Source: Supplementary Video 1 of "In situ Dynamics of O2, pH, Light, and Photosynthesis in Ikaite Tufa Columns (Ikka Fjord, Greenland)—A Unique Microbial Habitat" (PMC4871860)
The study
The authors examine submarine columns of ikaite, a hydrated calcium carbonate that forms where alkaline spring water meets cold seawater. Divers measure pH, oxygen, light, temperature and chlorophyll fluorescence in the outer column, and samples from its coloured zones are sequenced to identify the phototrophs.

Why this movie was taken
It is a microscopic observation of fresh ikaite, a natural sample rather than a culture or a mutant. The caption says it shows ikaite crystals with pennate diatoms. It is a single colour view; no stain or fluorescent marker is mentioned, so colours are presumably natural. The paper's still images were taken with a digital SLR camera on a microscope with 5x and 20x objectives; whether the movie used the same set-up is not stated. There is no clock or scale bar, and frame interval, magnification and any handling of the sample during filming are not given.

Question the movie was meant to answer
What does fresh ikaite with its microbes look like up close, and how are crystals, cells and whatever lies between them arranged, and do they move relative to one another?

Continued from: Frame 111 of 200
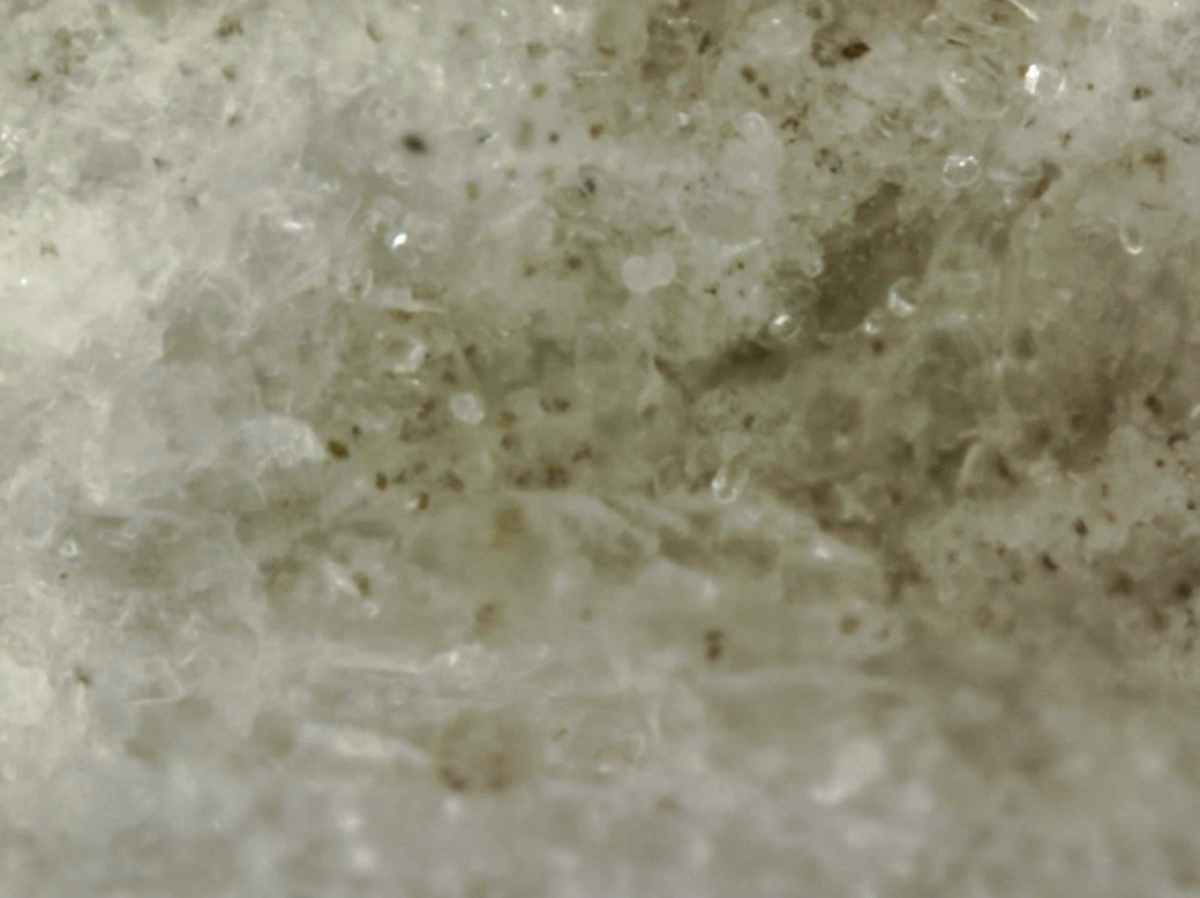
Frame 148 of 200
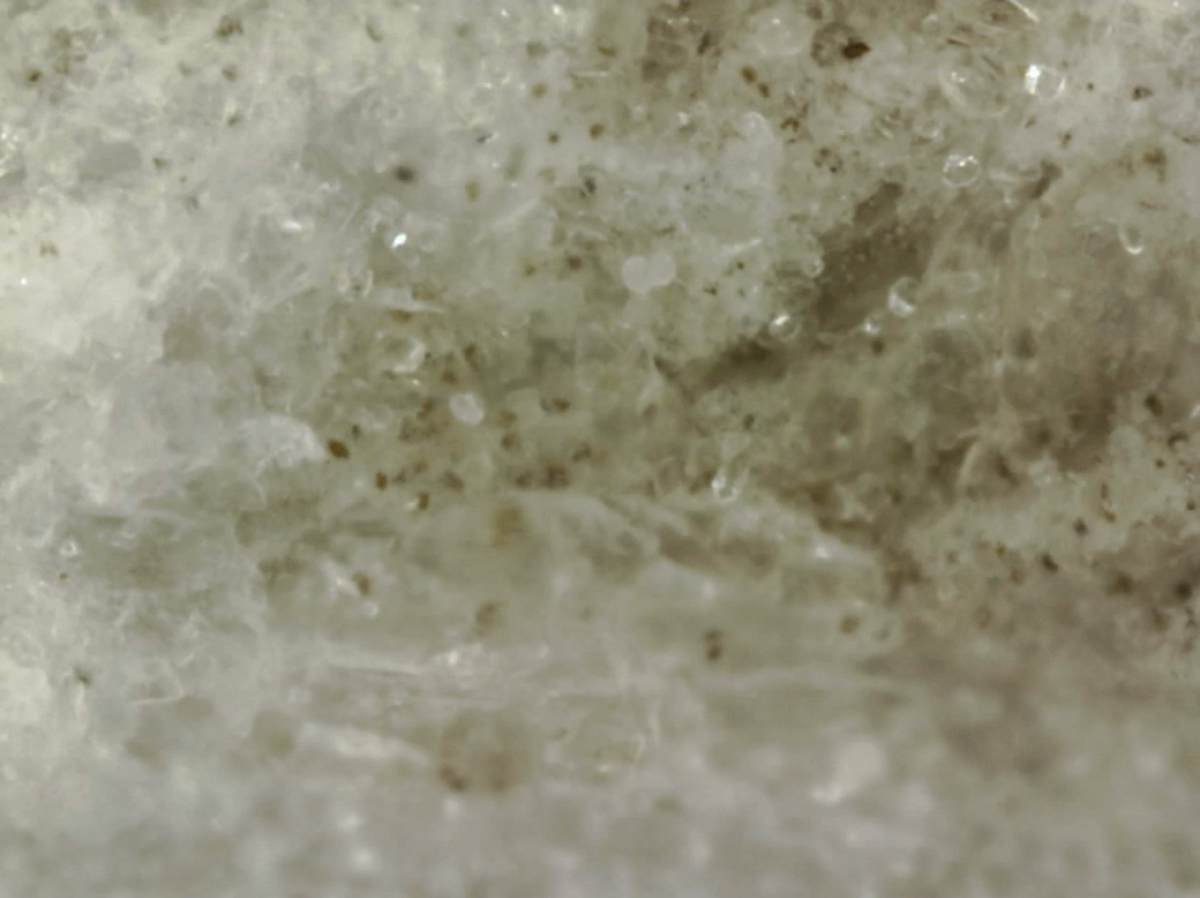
Loose bodies keep drifting over the ikaite toward the lower crystals while the attached microbes stay behind. The dark body now lies about one and two-thirds of its widths from its frame 111 position. Part of that is one abrupt step, but its position averaged over a cycle has also advanced about one and a half widths, so the drift is real. The elongated companion has moved by the same amount and now partly overlaps another fixed pigmented body. The pale body has crossed much of the hollow, travelling about a third further than the pair.

The rocking weakens around frames 120–135, then strengthens again from about frame 139, and the abrupt step belongs to this burst. The pale patch across the hollow swings with it by about half the dark body's width, yet its pigmented bodies do not come loose. So attachment here holds through repeated pushes, whereas the drifters are evidently unattached. Drift at unequal speeds disfavours a rigid film or dirt on the optics. No diatom gliding is resolved among the bodies on the crystals.

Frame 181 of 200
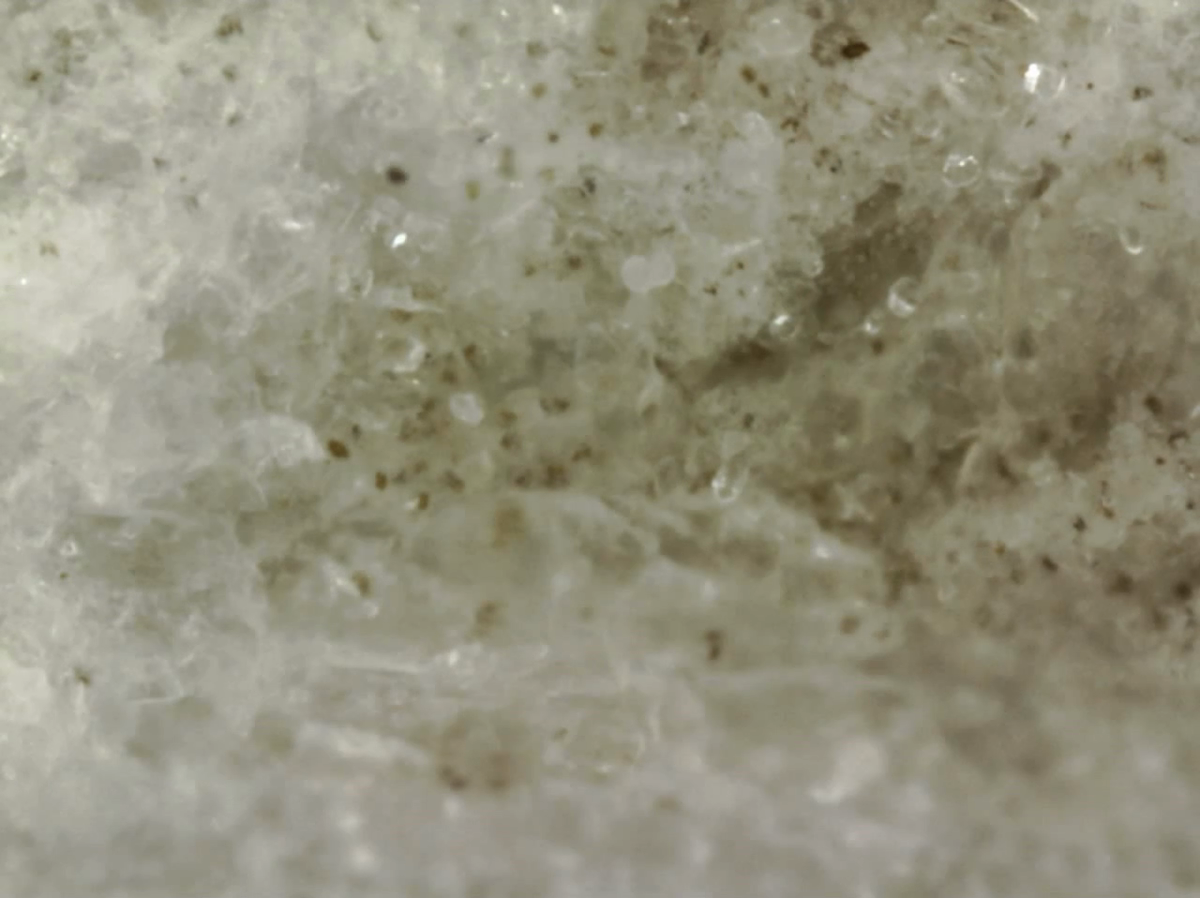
Drift over the ikaite slows and the rocking dies away again, while the attached microbes show no lasting change. The dark body lies only about a third of its width from its frame 148 position, but that frame caught it at the peak of a swing. Averaged over a cycle it has still advanced about two-thirds of a width. The pale body in the hollow has gone well over one such width in the same direction, so water there probably moves faster. Recently the pair pauses, steps toward the hollow by about half a width, then comes to rest.

The elongated companion keeps its spacing and orientation. Its lower end still overlaps the small fixed pigmented body, which is therefore hidden and not lost. A rod this shape could be a detached pennate diatom, though no shell is resolved; being carried without turning is no sign of gliding. The pale patch across the hollow, after a strong swing near frame 151, rocks only about a quarter of the dark body's width. The other pigmented bodies keep their places, though slow gliding could be missed at this magnification.

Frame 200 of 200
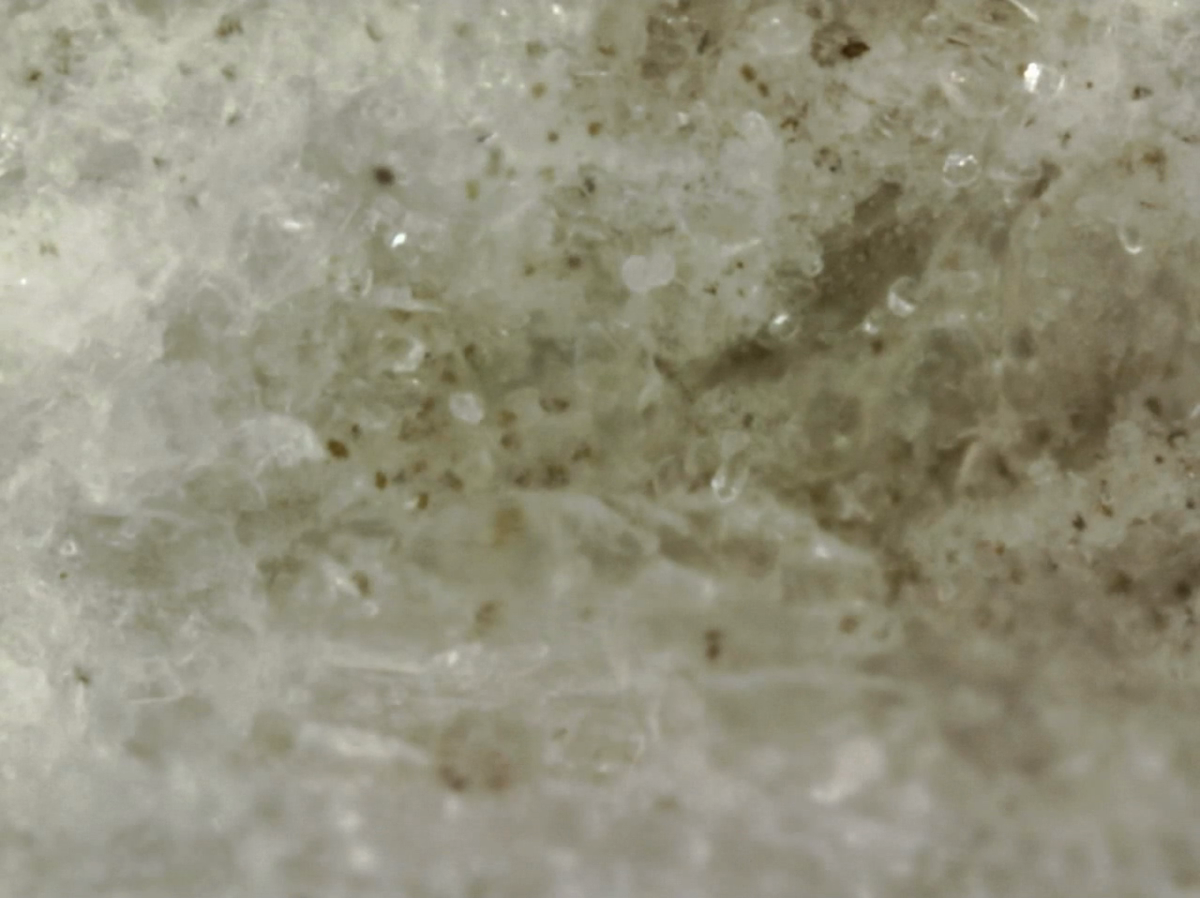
The ikaite framework and its resident microbes end the movie arranged as they began, while loose bodies are still creeping past them. The dark body now lies about two-thirds of its width further from the central hollow, and over the whole movie it has travelled about four widths. Its latest movement runs steadily outward, nearly pauses, then turns slightly back. The elongated companion matches it and has moved clear of a small fixed pigmented body, which is still in place. The pale body has reached the far end of the hollow, having drifted about 1.6 times as far as the pair since about frame 40.

The rocking is now the weakest of the movie. The pale patch across the hollow has settled to within half a pixel of its early average position, which fits a flexible but lasting attachment, perhaps by exopolymers known to coat ikaite crystals (PMC11035741). The unequal drift fits particles in moving water better than debris on the optics. No gliding, division or crystal growth is resolved, which over an unknown, perhaps short, duration does not show the cells are inactive.

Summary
Fresh ikaite is a porous, translucent mineral framework in which crystals provide surfaces, light paths and wet crevices for phototrophs. Pigmented bodies, probably including the captioned pennate diatoms, lie on and between the crystals, densest around the central hollow. Across frames 1–200 the framework and most pigmented bodies keep their places, consistent with trapping in pores or attachment by exopolymers, which are known to coat ikaite crystals (PMC11035741) but are not visible here.

Two kinds of material move. Loose bodies drift: a dark one, an elongated companion at nearly constant spacing, and several faint pale ones elsewhere. The dark body swings about every nine frames at first, advances about four of its widths toward the lower crystals between about frames 25 and 160, then slows. A pale body crossing the hollow drifts about 1.6 times as far from about frame 40. Anchored material only rocks: a pale patch carrying pigmented bodies, across the hollow, and one or two small bodies swing to the same rhythm and return. The rocking fades by about frame 75, revives around frames 88–115 and 139–155, and is weakest at the end. No gliding, division or crystal growth is resolved.

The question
The movie answers this partly. Arrangement is fairly clear in every frame: pale crystals form a continuous framework, and pigmented bodies are scattered through it and concentrated around the hollow. What fills the spaces is not resolved, so polymer gel and buried biofilm remain inferences. Silica shells are not resolved either, so I cannot say which bodies are diatoms.

On movement, the movie shows three behaviours: most crystals and pigmented bodies are fixed, a few loosely held pieces rock and recover, and unattached bodies drift past. Shared timing, unequal drift and recovery of the anchored pieces fit water moving over the ikaite, probably after knocks or vibration. They do not demonstrate diatom motility, nor flow through the pores.

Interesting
First, the pigmented bodies cluster around the hollow, at about twice their density far from it. Cells may settle where water, nutrients or shelter are better, or loose grains may simply collect there. I am fairly sure of the pattern, not its cause. Chlorophyll imaging with pore mapping would separate living phototrophs from detritus.

Second, the pale patch rocks by up to four-fifths of the dark body's width, yet settles to within half a pixel of its early average position. It could be a crystal flake or a piece of biofilm on a flexible attachment. I am confident that it rocks and returns, less so of its nature; refraction at a rippling water surface could add to the motion. A gentle, measured flow with a polymer stain would test for a tether.

Third, the elongated drifter has the proportions of a pennate diatom and moves partly sideways without turning, so it is carried and not gliding. I am confident of the shared motion, not of its identity. A single layer of dirt on the optics would not explain the faster pale body; raw footage and refocusing through the water would settle what remains.

